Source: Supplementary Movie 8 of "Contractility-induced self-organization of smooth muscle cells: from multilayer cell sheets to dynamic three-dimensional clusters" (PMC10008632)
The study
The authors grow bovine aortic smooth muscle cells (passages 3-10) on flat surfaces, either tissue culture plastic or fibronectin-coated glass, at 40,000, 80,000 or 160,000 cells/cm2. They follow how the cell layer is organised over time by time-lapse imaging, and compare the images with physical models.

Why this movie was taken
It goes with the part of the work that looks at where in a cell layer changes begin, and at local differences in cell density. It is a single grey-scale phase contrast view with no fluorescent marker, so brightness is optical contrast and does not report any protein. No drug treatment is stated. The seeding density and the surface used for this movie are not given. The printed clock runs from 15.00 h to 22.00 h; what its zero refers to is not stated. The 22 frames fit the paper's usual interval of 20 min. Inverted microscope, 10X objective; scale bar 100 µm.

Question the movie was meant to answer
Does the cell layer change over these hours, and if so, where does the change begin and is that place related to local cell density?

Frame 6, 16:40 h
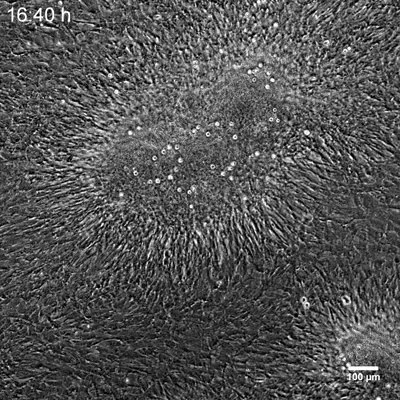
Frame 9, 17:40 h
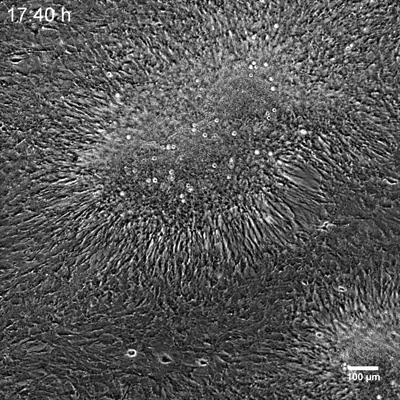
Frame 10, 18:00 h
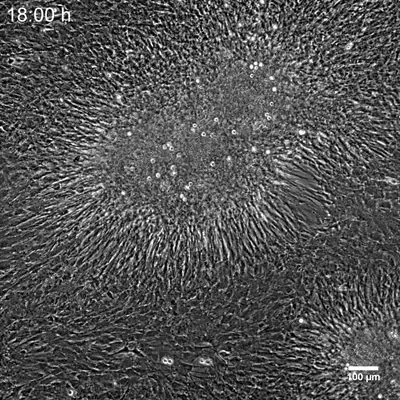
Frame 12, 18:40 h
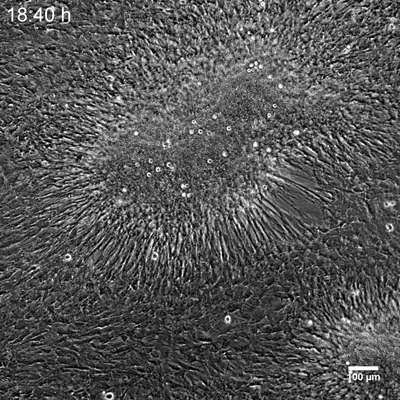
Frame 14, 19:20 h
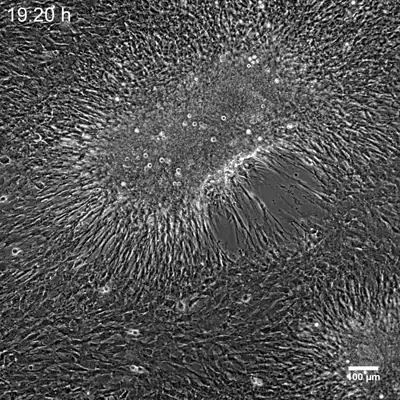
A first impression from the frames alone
Delayed rupture: a weak patch in the spoke ring persists for about two hours before opening. Frames show a smooth, finely striped patch among the spokes at 17:00. Strands span it through 18:40, and clear open ground with a bunched inner edge appears at 19:00-19:20. The crowded centre, flat region and most of the ring stay intact. Established: materials and tissues under sustained load can fail after a delay as bonds creep and break. Inference: the sheet fails by slow loss of adhesions at a density or thickness step, so the place is set by the transition zone and the time by damage build-up. The patch gives a visible warning before failure.

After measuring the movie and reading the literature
Local stretching precedes tearing in muscle cell sheets
In three of three time-lapse fields of smooth muscle cells, the place where the sheet first opened was already the fastest-stretching place in view, from about 40 minutes to over five hours before the hole or main tear, although some later tears came without this sign.

Contractile muscle cells in culture gather into crowded mounds ringed by spoke-like cells, and the sheet then tears. Does a patch on one flank warn of the tear?

Limits first. Force, adhesion and cell number were not measured, so the cause is untested. Only three fields show a first opening, and I knew the sites when I made the maps.

The patch is real. Its local contrast is ordinary for the ring at 15:00-15:40, and falls to the 3rd percentile at 17:00 and the 1st at 17:20. Nearly bare ground follows at 19:00-19:20; there is no drift. It is not a static weak spot, though: it grows, and a second smooth zone forms about 115 um away. A second hole opens by 19:00 with little smooth warning. A long smooth stage occurs in Movie 1 but not Movie 2, so in 2 of 3 fields.

Motion is the more consistent sign. Maps of stretch rate, made from earlier frames only and without a chosen site, put the field maximum at or next to the first opening in 3 of 3 fields. In the main movie this begins with the window ending 17:20, together with the visible patch and about two hours before opening; earlier windows miss it. In Movie 1 it begins by 01:40, the patch clears after 03:00, and the large tear comes at 07:00. In Movie 2 it is there by 01:00-01:20, while contrast is unchanged, and the hole appears at 01:40-02:00. An older gap beside it was neither the maximum nor the first to enlarge.

The sign is not general. Two later tears, at the main movie's top right and Movie 1's top, had no local stretch signal, although the second may start outside the view. Movie 1 also began with two equally stretched places where the stretch faded. Movies 3 and 4 start too late.

The first reader's creep-and-damage mechanism remains possible but untested: separation generally speeds up in the main movie, and is steady for over two hours in Movie 1. A density step does not suffice, since the left flank has a similar texture step and stays closed.

The source reports holes bridged by strained cells, fracture-like opening and a loose density link, and S3 shows stretch around finished aggregates. Local strain before failure is known elsewhere. What is left is its timing and place here. Blinded maps from many fields, with nuclei and traction, would decide whether stretch or density predicts the site.

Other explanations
1. The patch is already a hole bridged by strained cells, as the paper words it: about 60%, compatible with the above. Contrast falls gradually to bare values, but phase contrast cannot separate very thin cells from bare ground with strands. In Movies 1 and 2 stretch precedes clear contrast loss, so this cannot be all of it.
2. Pre-existing thin or cell-poor site: about 15%. Against: patch site ordinary in frames 1-3; Movie 2's existing gap was not the site. For: adjacent (310,205) was low-contrast from frame 1 (1st-8th percentile) at the flat zone's edge, and separation was already 5-9 um/h; no earlier frames.
3. Creep/damage under steady load versus rising contraction: not separable; no force data.
4. Cell division as trigger: under 5%; rounded cells at 17:00-17:20 lie about 155 um from a patch already visible.
5. Focus/display artefact: under 3%; local, growing, with matching motion.
6. Chance or hindsight: sites were known before the maps were made and window settings were ours, though the maximum was found without a seed. Three fields only; independence of dishes is not stated.

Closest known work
PMC10008632 (opened, source) is nearest: same movies, bridged strained holes, PIV of hole opening, fracture framing, density link. Left as new: the first-opening site is the field's stretch-rate maximum beforehand (3 of 3 fields), with lead times, and the long smooth stage in 2 of 3.
PMC11525174 (passages): suspended epithelia; cracks follow accumulated stress, pause and propagate; holes about 90 min after calyculin raises tension. Same: delayed contractile failure. Differs: drug-driven, no substrate, no spoke ring.
PMC13469578 (passages): model where separating +1/2 defects make large local strains that initiate holes. Same: local strain before a hole. Differs: simulation, epithelial setting. It cites a review, 'Microscopic precursors of failure in soft matter' (not opened).
PMC12981016 (search opening only): delayed rupture of elastomers; not tissue.

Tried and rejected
Static weak patch: rejected, it grows and shifts. Long smooth patch as a general warning: rejected, absent for Movie 2 and the main second hole. Forecast from the first 100 min of the main movie: failed. Stretch as a warning for all tears: rejected, two later openings lacked it. Texture step as sufficient cause: not supported. Division and focus: unlikely. Raw-contrast area <18 was too noisy before frame 12.

